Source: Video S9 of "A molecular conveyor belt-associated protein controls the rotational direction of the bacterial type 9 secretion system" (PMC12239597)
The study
Flavobacterium johnsoniae glides using a rotary motor, the type 9 secretion system (T9SS), thought to drive a cell-surface conveyor belt carrying the adhesin SprB. The authors study how GldJ, a belt-associated protein, and GldK, a motor ring protein, affect motor rotation and gliding.

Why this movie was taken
To examine motor rotation in strains that lack the last eight amino acids of GldJ (GldJ ΔC8) and also carry a single GldK point mutation. Cells were sheared through narrow tubing and tethered to glass with anti-SprB antibody, so that a turning motor turns the whole cell body. Greyscale light-microscope images; no fluorescent marker. The file shows example cells from different strains: the first frame is labelled GldK N307S and the last GldK R73S, so it seems to be several clips joined together. Printed labels also give the authors' direction call (CW or CCW). A clock in seconds is printed (0s in the first frame, 4s in the last); it probably restarts with each clip. Scale bar 5 µm.

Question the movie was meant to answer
Do tethered cells of these strains rotate, and if so in which direction and how steadily?

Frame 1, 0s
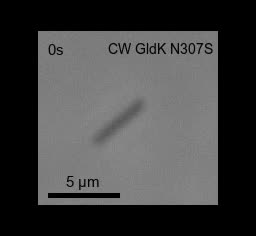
The rod, about 4 µm long, is one *Flavobacterium johnsoniae* cell, set up so that its whole body reports the turning of a motor too small to see. From other work, GldL and GldM form the motor's inner-membrane core and use the proton gradient to drive rotation. GldM spans the periplasm to a ring containing GldK and GldN under the outer membrane. In the working model, this rotation drives a belt associated with the lipoprotein GldJ, which carries SprB along the cell surface; when SprB grips a substrate, the cell glides. Shearing probably shortens or disrupts the SprB filaments, so that antibody can pin a remaining SprB to the glass and torque turns the body instead of moving it forward.

This cell lacks the last eight residues of GldJ and carries GldK N307S. Sheared wild-type cells were reported earlier to turn mainly counterclockwise, whereas losing the C-terminal region of GldJ flips the motor's direction (PMC13104615), so belt and motor evidently communicate. The test here is whether also changing the ring protein alters that direction or its steadiness.

At 0 s the cell lies nearly flat, with both poles visible along its length, as a side-on tether would allow. One orientation cannot show rotation or locate the tether; "CW" is the authors' call, still to be checked.

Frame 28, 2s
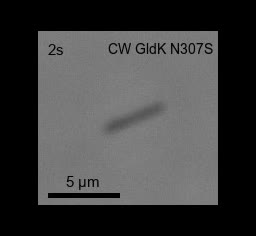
The motor in this double mutant works, and it turns the tethered body clockwise, which supports the authors' call. The rod swings round in the plane of the glass by roughly 20° per recorded frame, completing about one and a half turns at roughly 0.6 turns per second, with one hesitation of about a tenth of a second and no reversal. Brownian wobble would wander both ways, so this sustained one-way motion implies continuous torque. By the end the cell has almost regained its tilt but is displaced by about 1 µm, as expected if its poles have swapped around an off-centre tether.

So neither losing GldJ's tail nor the N307S change in GldK stops torque generation, probably because the proton-driven GldL-GldM core is intact. Clockwise is opposite to the usual wild-type sense, but it is the sense expected from losing GldJ's C-terminal region alone (PMC13104615). N307S therefore need not have contributed to it: this motor still behaves like the GldJ mutant. One cell cannot show whether others of this genotype do the same.

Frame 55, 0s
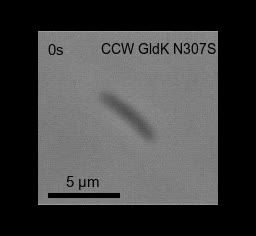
The clockwise-turning motor of the first cell keeps driving through the end of its clip, for just over one further turn, without reversing or stalling. The body's midpoint circles a fixed spot roughly half a micrometre away and returns to its starting side, supporting a single off-centre tether. Turning eases from about 20° to about 16° per recorded frame, which could mean slightly less torque or more drag near the glass; the movie cannot separate these.

The clip now changes to a second, gently curved cell of the same genotype, called counterclockwise. This is not the first motor reversing, and so short a view cannot yet confirm the call. If it does turn counterclockwise, this GldJ ΔC8 GldK N307S genotype does not dictate one direction. Some of its motors would then run in the wild-type sense despite the missing GldJ tail, perhaps because the altered GldK ring changes how the shortened GldJ acts on the motor.

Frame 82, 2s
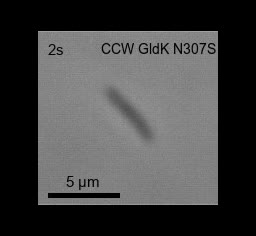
The tethered motor in the second cell turns the body counterclockwise, so this genotype can drive rotation either way. Over about 2.5 s, the body completes almost one full turn at roughly 0.4 turns per second, without reversing or stopping. Its bowed side travels right round with the rotation, which confirms that this is a true turn rather than a rod rocking back to its starting tilt. The body's midpoint circles about half a micrometre from the pivot, again pointing to one off-centre tether.

This is the wild-type sense, regained in a cell whose GldJ tail is missing. Since losing that region alone is reported to flip the motor (PMC13104615), N307S may let the ring override the effect of the shortened GldJ, though not in every cell, as the clockwise one shows. Neither cell has switched so far. The slower turning than in the first cell need not mean weaker torque, because this cell is slightly longer (nearly 5 µm) and drag rises steeply with length. Two chosen examples cannot show how common each direction is.

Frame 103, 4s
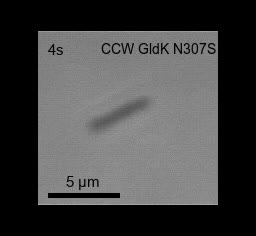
The second cell's motor keeps turning its body counterclockwise, so this direction has held for about 4.5 s of the clip without a reversal. The body sweeps about 250° more, roughly 0.7 of a turn, while its midpoint circles the same way about half a micrometre from a fixed pivot, so the SprB tether has neither slipped nor let go.

The rotation is one-way but not uniform: the body advances about 10° per recorded frame at first, then nearer 15°. It was slow and fast at these same orientations on the previous turn. That repeat argues against random fluctuations in the proton-driven core and favours something that comes round once per turn, such as drag changing as one end dips toward the glass, or a resisting tether. The curve of the body also flattens at the same orientation on both turns, so the cell probably tilts or rolls slightly on its flexible tether as it goes round.

Both N307S cells have now held opposite directions throughout their sampled clips. That suggests that direction is stable within a motor over seconds, though rarer switching would be missed.

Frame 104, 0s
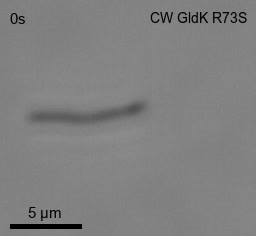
The comparison moves to a different change in the motor ring: this third cell still lacks GldJ's last eight residues, but carries GldK R73S instead of N307S. The previous motor has not reversed; this is a separate cell, called clockwise by the authors. A single orientation cannot yet show that its motor turns.

Because residues 73 and 307 lie far apart in the GldK sequence, clockwise rotation here would suggest that ring torque survives changes at more than one site, though folding could bring them close together.

The body is about 8 µm long and bent near its middle, roughly twice the first cell's length. It may be nearing division, though no constriction is visible. Rotational drag rises close to the cube of length, so a motor of equal torque should turn this body several times more slowly, especially if tethered off-centre. Slow rotation would therefore not by itself mean that R73S weakens the motor.

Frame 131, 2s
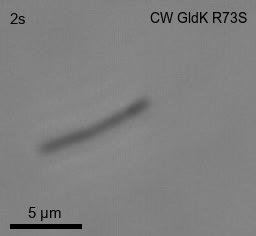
The motor in this GldJ ΔC8 GldK R73S cell is working: it swings the long body clockwise through nearly two turns, at about 0.8 turns per second. The views are spaced closely enough to agree with the authors' call, though not to exclude very brief pauses. One pole stays within about 1 µm of a fixed point while the other sweeps a wide circle, so SprB is holding the cell near one end.

My expectation that this body would turn several times more slowly was wrong: it turns faster than either N307S cell despite much greater estimated drag. In other work, tethered *F. johnsoniae* motors kept about the same speed under different loads, rather than delivering constant torque. This cell fits that behaviour, although its height above the glass, which also affects drag, is unknown.

R73S with the shortened GldJ therefore still allows strong torque. Clockwise rotation is not peculiar to N307S, and it is the sense expected from the GldJ change alone.

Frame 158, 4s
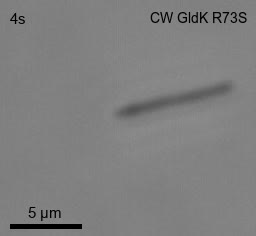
The R73S motor keeps driving the body clockwise for roughly another one and a half turns. Its average is about 0.6 turns per second, roughly a fifth below the previous stretch. The tethered pole still circles within about 1 µm of the same point, so the SprB anchor has held under sustained torque, with no sign of a reversal.

Rotation is distinctly uneven: the body slows to about 11° per recorded frame for nearly half a second, then speeds up to as much as 40°. On the next turn it passes quickly through the orientation where it had slowed, so a fixed obstacle on the glass is a poor explanation. Passing contact by the long free end, tether flexing or fluctuating torque could each produce this. Such variation weakens my earlier suggestion that this cell behaves as a near-constant-speed motor.

All three chosen cells therefore rotate persistently, though not steadily. They show that torque survives with shortened GldJ and either GldK change, but not whether the belt moves or the cells can glide.

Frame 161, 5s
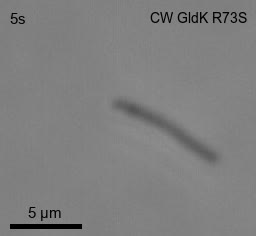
The R73S motor is still turning the cell clockwise, at an even pace for this short interval. The body advances about 20° and then slightly more, roughly 43° in all, between the 11° and 40° extremes seen earlier. That is close to the previous 0.6 turns per second, so the earlier unevenness was not a lasting slowdown.

The cell turns like a lever. As the free end sweeps about 5 µm, the near pole moves the opposite way by about 0.7 µm, placing the SprB tether roughly 1 µm inside that pole.

The body goes from nearly straight to gently bent, with its free end ahead of its base. Drag should make that end lag, so this is probably the cell's existing curve, brought into view as it rolls or tilts on a flexible tether; the same bend has appeared once on each earlier turn. Such movement would change its drag and could contribute to the uneven speed without any change in motor torque, though the frames cannot prove this.

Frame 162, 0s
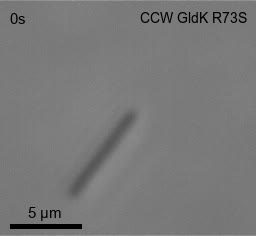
The comparison now passes to a fourth cell, also GldJ ΔC8 GldK R73S but called counterclockwise, so the clockwise R73S motor has not reversed. That motor held one direction throughout its sampled clip. A single orientation cannot yet show that the new cell turns.

If the call holds, both genotypes will have shown both directions, and neither GldK change alone would dictate the sense of rotation. Losing the C-terminal region of GldJ is reported to flip the motor away from the wild-type sense (PMC13104615), and the tail is missing in every cell here. A counterclockwise R73S cell would therefore suggest that this GldK change, like N307S, can partly compensate for the lost tail. Judging that still needs counts of many cells, with the GldJ ΔC8 parent alongside.

This body is about 7 µm long, close to its clockwise counterpart, so drag is better matched than between the N307S cells. It looks straighter, but its tether position, which also sets drag, is not yet known.

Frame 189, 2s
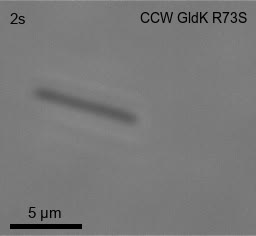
The motor in this GldJ ΔC8 GldK R73S cell turns the body counterclockwise, so both genotypes have now shown both directions. Neither GldK change alone sets the sense of rotation, but each is compatible with the wild-type sense in a cell without the GldJ tail. The free end sweeps about 290° around the opposite pole, which stays within roughly 0.4 µm of one point, so SprB is holding the cell almost at that pole.

The drive is very uneven: about 10° per recorded frame at first, with one momentary check, then about 25°. The body then slows and just after 2 s all but stops, turning about 1° in 0.3 s without a visible reversal, before starting to move again. The fast stretch matches the clockwise R73S cell, which should carry similar drag because its free arm is also about 7 µm, so this motor can probably deliver comparable torque.

The body's apparent length barely changes, ruling out a large tilt but not a slight dip toward the glass. The halt could come from brief sticking of the free arm, perhaps through another SprB, or from a drop in torque.

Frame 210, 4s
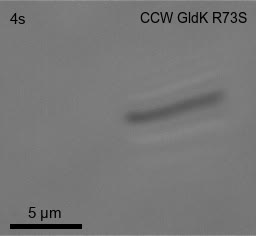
The counterclockwise R73S motor resumes after its near-stall and keeps its direction, carrying the free arm about 210° further, but it stops again on the way. The arm first picks up to roughly 15-25° per recorded frame. Just after 3 s it holds one orientation for about 0.4 s without visibly turning back, restarts at about 8-10°, and accelerates to nearly 30° by the end. The two halts lie about 80° apart, so a single fixed obstacle cannot explain both. Transient sticking, perhaps through other SprB molecules, or intermittent torque still could.

The gentle curve persists during the halt, when rotational drag should vanish, and the free end again leads, so the curve is probably the cell's own shape. The body looks slightly shorter during the final fast swing, perhaps because the arm lifts from the glass and meets less drag.

The near pole shifts opposite to the free arm by about 0.4 µm, so the SprB tether still holds just inside that pole. In this sample, direction is steadier than speed.

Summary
The type 9 motor of *F. johnsoniae* turns proton flow into rotation. In the working model, this rotation drives a GldJ-associated belt carrying SprB. Here antibody pins SprB to glass, so torque turns the cell body instead. Each clip shows a different cell lacking the GldJ tail. The first N307S cell turns clockwise, at about 0.6 turns per second over the first 2.5 s, then about 0.5. The second N307S cell turns counterclockwise for about 4.5 s, at about 0.4 turns per second. The R73S cells pivot near one pole. One turns clockwise over 5 s, at about 0.8 and later 0.6 turns per second, with an uneven stretch between 2 and 4 s. The other turns counterclockwise over 4 s, averaging about 0.3 turns per second and all but stopping for 0.3-0.4 s just after 2 s and again just after 3 s. No cell visibly reverses or loses its tether. Torque therefore survives both combinations of changes, probably because the GldL-GldM core is intact.

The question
The movie answers this partly. It clearly shows that both double-mutant strains can rotate in either direction: clockwise and counterclockwise for N307S (first and second clips), and the same for R73S (third and fourth). Comparing 0 s with later frames in each clip supports all four of the authors' direction calls. Direction is steady for 4-5 s. Speed is fairly even in the clockwise N307S cell, varies with orientation in the counterclockwise one, is variable in the clockwise R73S cell, and is interrupted in the counterclockwise one. Four chosen cells cannot give the fraction turning each way or rule out rare switching. This file has no wild-type, GldJ ΔC8 or GldK-only cells; in the study's companion movies one wild-type cell turns counterclockwise (about 1.9 turns per second) and one GldJ ΔC8 cell clockwise (about 1.0). The counterclockwise double mutants are thus consistent with some return to the wild-type sense, but counts are needed to show it. Tethered cells cannot show whether gliding works.

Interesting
1. Losing the C-terminal region of GldJ is reported to flip the motor's direction (PMC13104615), yet one cell of each double mutant turns counterclockwise, the wild-type sense. The GldK changes may let the ring override the shortened GldJ, incompletely, since other cells stay clockwise. I am confident of the directions but not of the cause, because the GldJ ΔC8 parent may sometimes turn counterclockwise too. Counting directions in many cells of the parent and both double mutants would test it.

2. The clockwise R73S motor turns an 8 µm body held near its pole at least as fast as the 4 µm N307S cell turns, although its drag is probably over tenfold higher. The motor may adjust torque to load, or R73S may change output. I am confident of the speeds but not of the cause, because height above the glass is unknown. Changing viscosity on single cells would test it.

3. The counterclockwise R73S motor stops at two orientations about 80° apart, then resumes in the same direction. Extra SprB contacts or intermittent torque could explain this. By contrast, the counterclockwise N307S cell slows at the same orientation on successive turns, which points to drag or its tether. The halts are clear; the cause is uncertain. Faster recording with less antibody should reduce halts if they are adhesive.

